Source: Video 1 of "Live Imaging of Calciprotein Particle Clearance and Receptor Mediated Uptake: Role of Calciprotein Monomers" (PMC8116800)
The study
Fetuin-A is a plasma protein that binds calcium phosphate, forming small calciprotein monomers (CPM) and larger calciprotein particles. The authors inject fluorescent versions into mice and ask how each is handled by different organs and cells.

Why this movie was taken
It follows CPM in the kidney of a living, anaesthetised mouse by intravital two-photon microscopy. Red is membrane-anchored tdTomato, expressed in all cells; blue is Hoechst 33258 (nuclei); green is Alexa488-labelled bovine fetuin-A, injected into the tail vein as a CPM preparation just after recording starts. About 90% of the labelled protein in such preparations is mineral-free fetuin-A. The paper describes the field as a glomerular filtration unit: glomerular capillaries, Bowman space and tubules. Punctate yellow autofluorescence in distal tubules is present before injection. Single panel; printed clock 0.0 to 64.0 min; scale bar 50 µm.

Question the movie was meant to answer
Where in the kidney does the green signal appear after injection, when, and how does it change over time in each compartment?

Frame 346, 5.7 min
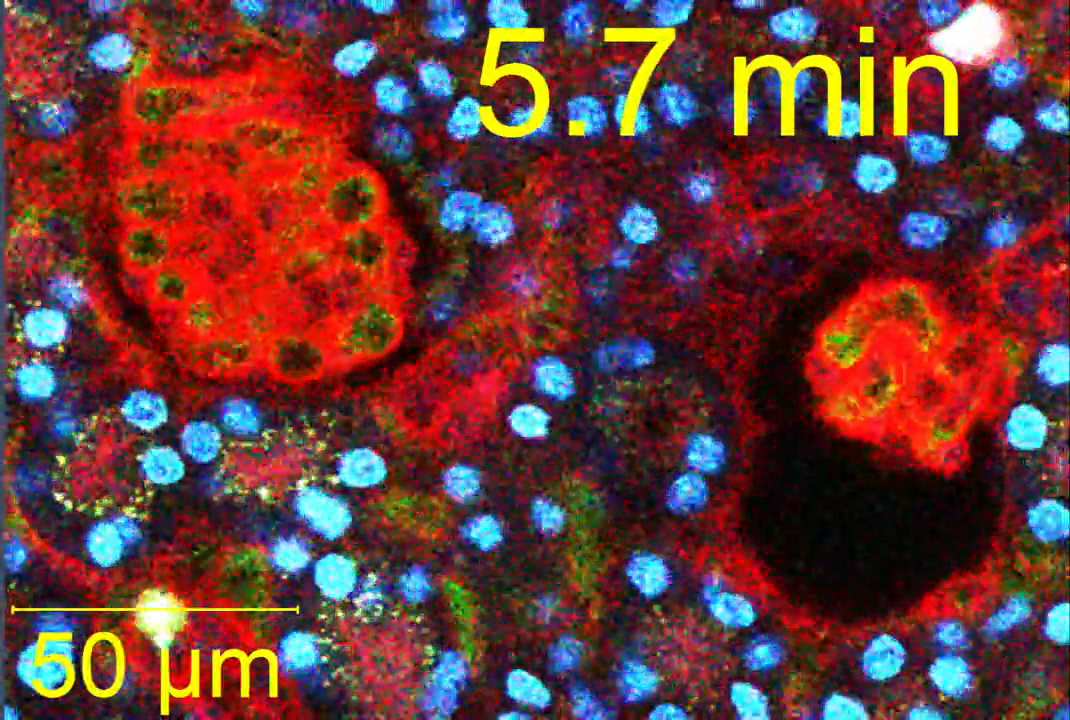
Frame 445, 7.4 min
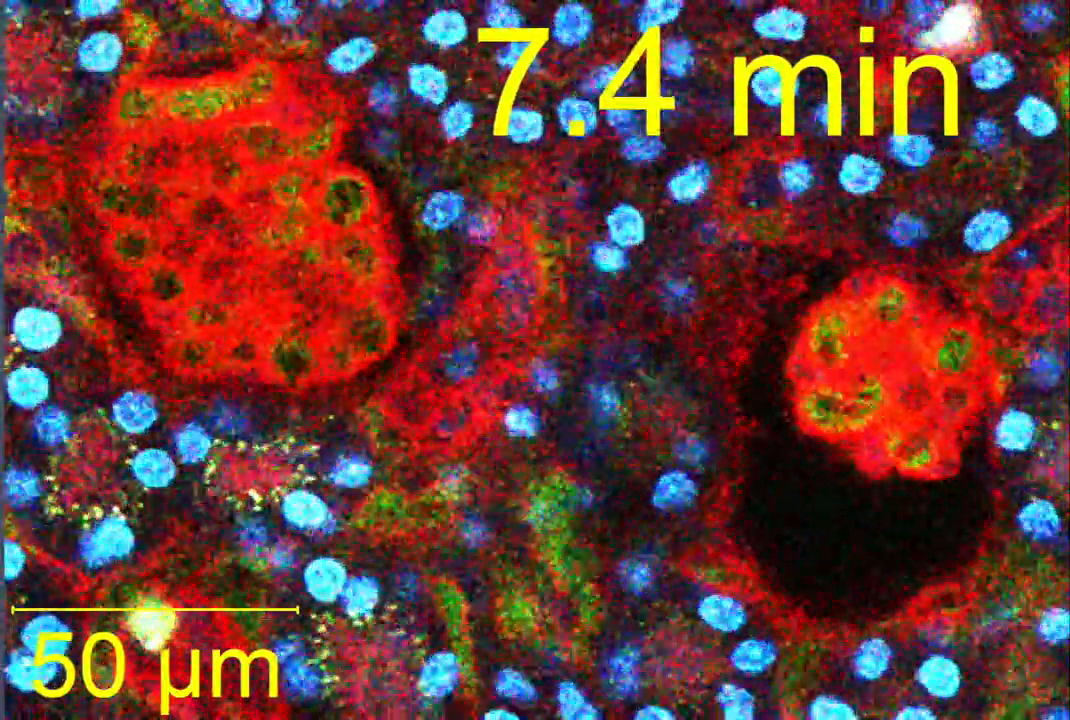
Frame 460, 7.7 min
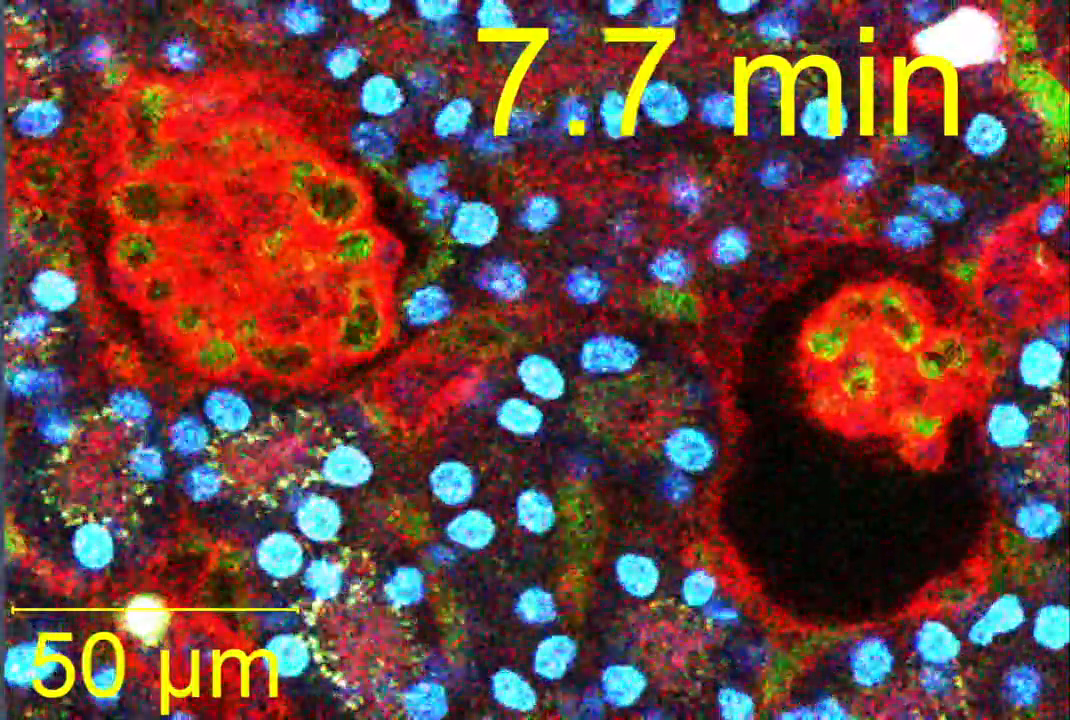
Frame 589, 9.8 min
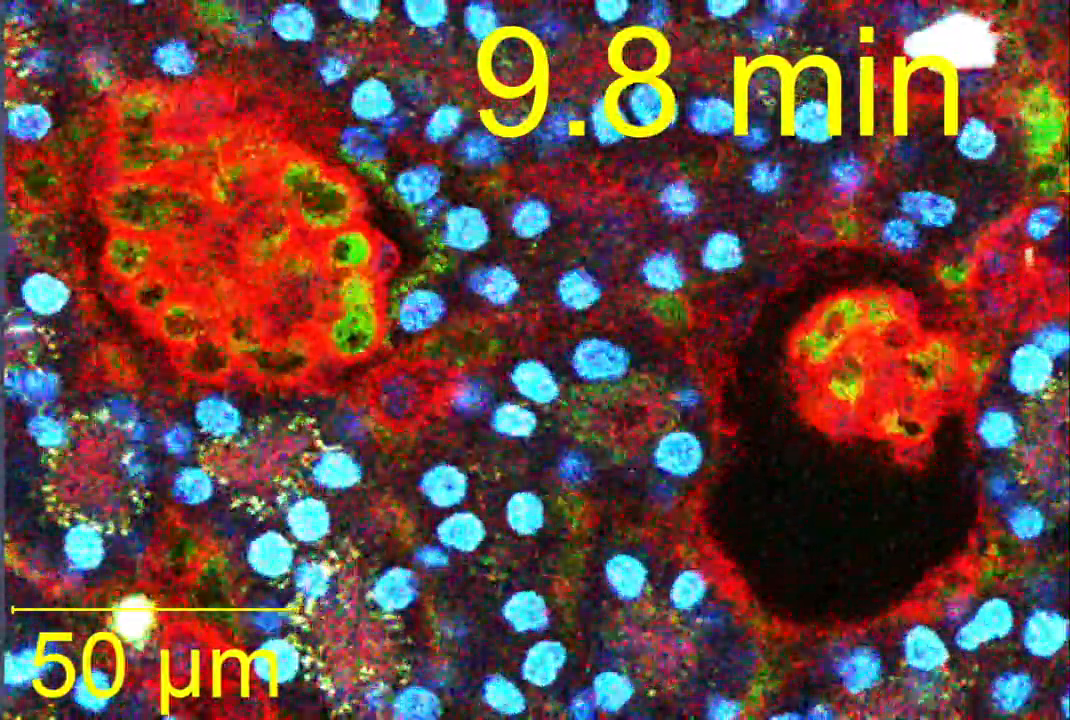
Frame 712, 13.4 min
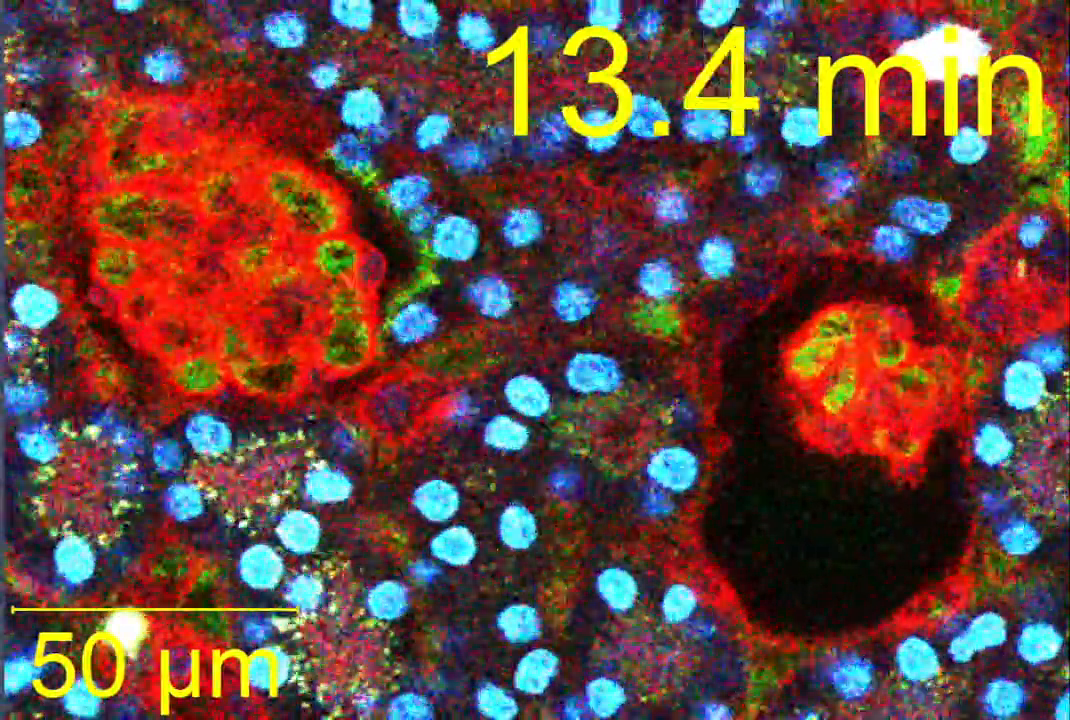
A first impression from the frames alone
Filtrate glow takes about 20 minutes to build although plasma is labelled within 30 seconds. Seen: the middle of this space brightens very faintly from about 4 min, rises to about 21-25 min and then changes little, while membrane and nuclear signals there stay flat. Tracer in the loops is already strong by 0.3 min. Known: filtrate normally replaces the small volume of Bowman space within seconds or less, so a protein filtered from steadily labelled plasma should reach its plateau almost at once. Inference: the slow climb needs another cause. The space may drain very slowly, the barrier may become leakier (for example through light damage), or label-bearing fragments released by other organs may slowly enter plasma and filter more freely than intact fetuin-A. The last option would mean that some of the tubule label is not intact protein. Slowly rising scattered light is a less interesting alternative.

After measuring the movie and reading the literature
Fluid around one kidney filter fills slowly
In a live mouse kidney, fluid around one small glomerulus took about 20 minutes to fill with a tracer that reached its blood within half a minute, as the paper itself plots, whereas fluid around the one neighbouring glomerulus ended no brighter than it began, so the cause may be local to that filter.

What cannot be settled comes first: this movie does not measure flow, drainage or barrier leakiness, so the cause of the slow glow is untested. There is one such glomerulus, with one neighbour for comparison.

The observation itself is real. In the wide Bowman space of the small glomerulus, green goes from 1.4 before tracer to 4.6 at 1-2 min, climbs to about 12.4 at 18-20 min and changes little up to 64 min, with red and blue flat. Both tufts are bright within half a minute. A small early step, probably blur or a video-compression refresh, precedes the climb.

It is also already in print: Figure 1B plots this space and its 20-min plateau. The paper does not, in the passages read, ask why filling should take so long when such a volume is normally replaced in about a second (inference).

A control for background came out mixed. Dark tissue and a tubule-lumen patch also brighten in mid-movie, roughly doubling by 9-11 min, then fall to or below their start. The neighbour's thin crescent is also raised at 7.7-13 min. Part of the slope between 5 and 16 min may therefore be focus or background. The lasting rise is not: at the end the references are low again, whereas the cavity is more than twice its early value and its centre outshines its own rim and the wall just outside.

The neighbour shares plasma, scan and display. Measured with the same mask and depth, it reads 7.4 at 1-2 min and 5.8 at 50-65 min, while the small one goes from 5.1 to 11.0. So 1 of 2 spaces builds up lastingly. That argues against a cause carried in the blood, such as slowly released fragments, and less strongly against light damage.

Slow turnover of the fluid in this glomerulus fits best, at about 50%. A time constant near 9 min would mean a few pL/min, hundreds to thousands of times below normal, but volume and mixing are assumed. A local barrier defect is the main rival.

Neither of two other movies clearly repeats the slow fill. In movie 3, with free fetuin-A, the space is labelled in under a minute, dips, then rises again after 20 min (Figure 3B). That late rise is not explained by slow turnover. It does show that the plotted monomer space was labelled sooner than the plotted CPM space, so the paper's live-imaging contrast may depend on the glomerulus chosen. Its tissue-section evidence is unaffected.

A freely filtered small dye in the same field would separate slow drainage from leakage.

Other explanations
1) Local barrier becoming leakier, including light damage (about 22%). For: steady rise under scanning; late rise in movie 3. Against: the neighbour, scanned equally, does not end raised; the rise stops near 20 min, although scanning became sparser from about 11.7 min, which partly fits this rival. Not excluded. 
2) Labelled fragments entering plasma and filtering freely (about 8%). For: would explain a late rise in movie 3. Against: the neighbour shares plasma and ends no brighter. Rescue would need fast-flowing neighbour fluid to carry too little label to see. 
3) Scatter, blur, focus or background (about 15%). For: transient rise in tissue references and in the neighbour at 5-16 min, correlation with surrounding ring, signal only about 5% of display range. Against: references fall back while the cavity stays high, and its core is brightest. 
4) Display scaling or compression (about 5%). Affects the first step and absolute values; red, blue and late references do not drift up.

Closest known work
Nearest: PMC8116800 (source, opened): same space and same curve. Left as new: only the comparison with the neighbour and the mismatch with normal turnover. 
PMC3044688 (passages opened): infected nephrons lose filtrate flow beside filtering neighbours in one field; same kind of contrast, but caused by infection and measured in tubules with dextran. 
PMC9192459 (passages opened): tracer passage through Bowman space into tubule; mouse rate about 7.45 nl/min. 
PMC8210690 (opened): mouse single-nephron rates, mean about 1.7, variable. 
PMC9525345 (passages opened): same imaging method with ochratoxin A; no slow Bowman-space fill in the passages read. 
PMC8938403 and PMC5341010: search results only.

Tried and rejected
Earlier wording that the neighbour shows no build-up: narrowed to no lasting build-up, because thin-crescent frames at 7.7-13 min read 12-15.6. These frames are 6-8 px deep and neighbour signal follows crescent thinness (r 0.70 with 1/depth), but the regression (R2 0.54) leaves a residual of +2.2 at 7.4-13 min and -2.7 at 4-7.4, so the gap stays unresolved. The small-tuft signal does not explain the core (r -0.28). Diffusion delay: near, mid and far zones rise together. Movie 2 mask not used. p = 0.30 for the neighbour treats frames as independent and is only descriptive. Searches gave no direct match for light-induced glomerular leakage or stagnant Bowman space.

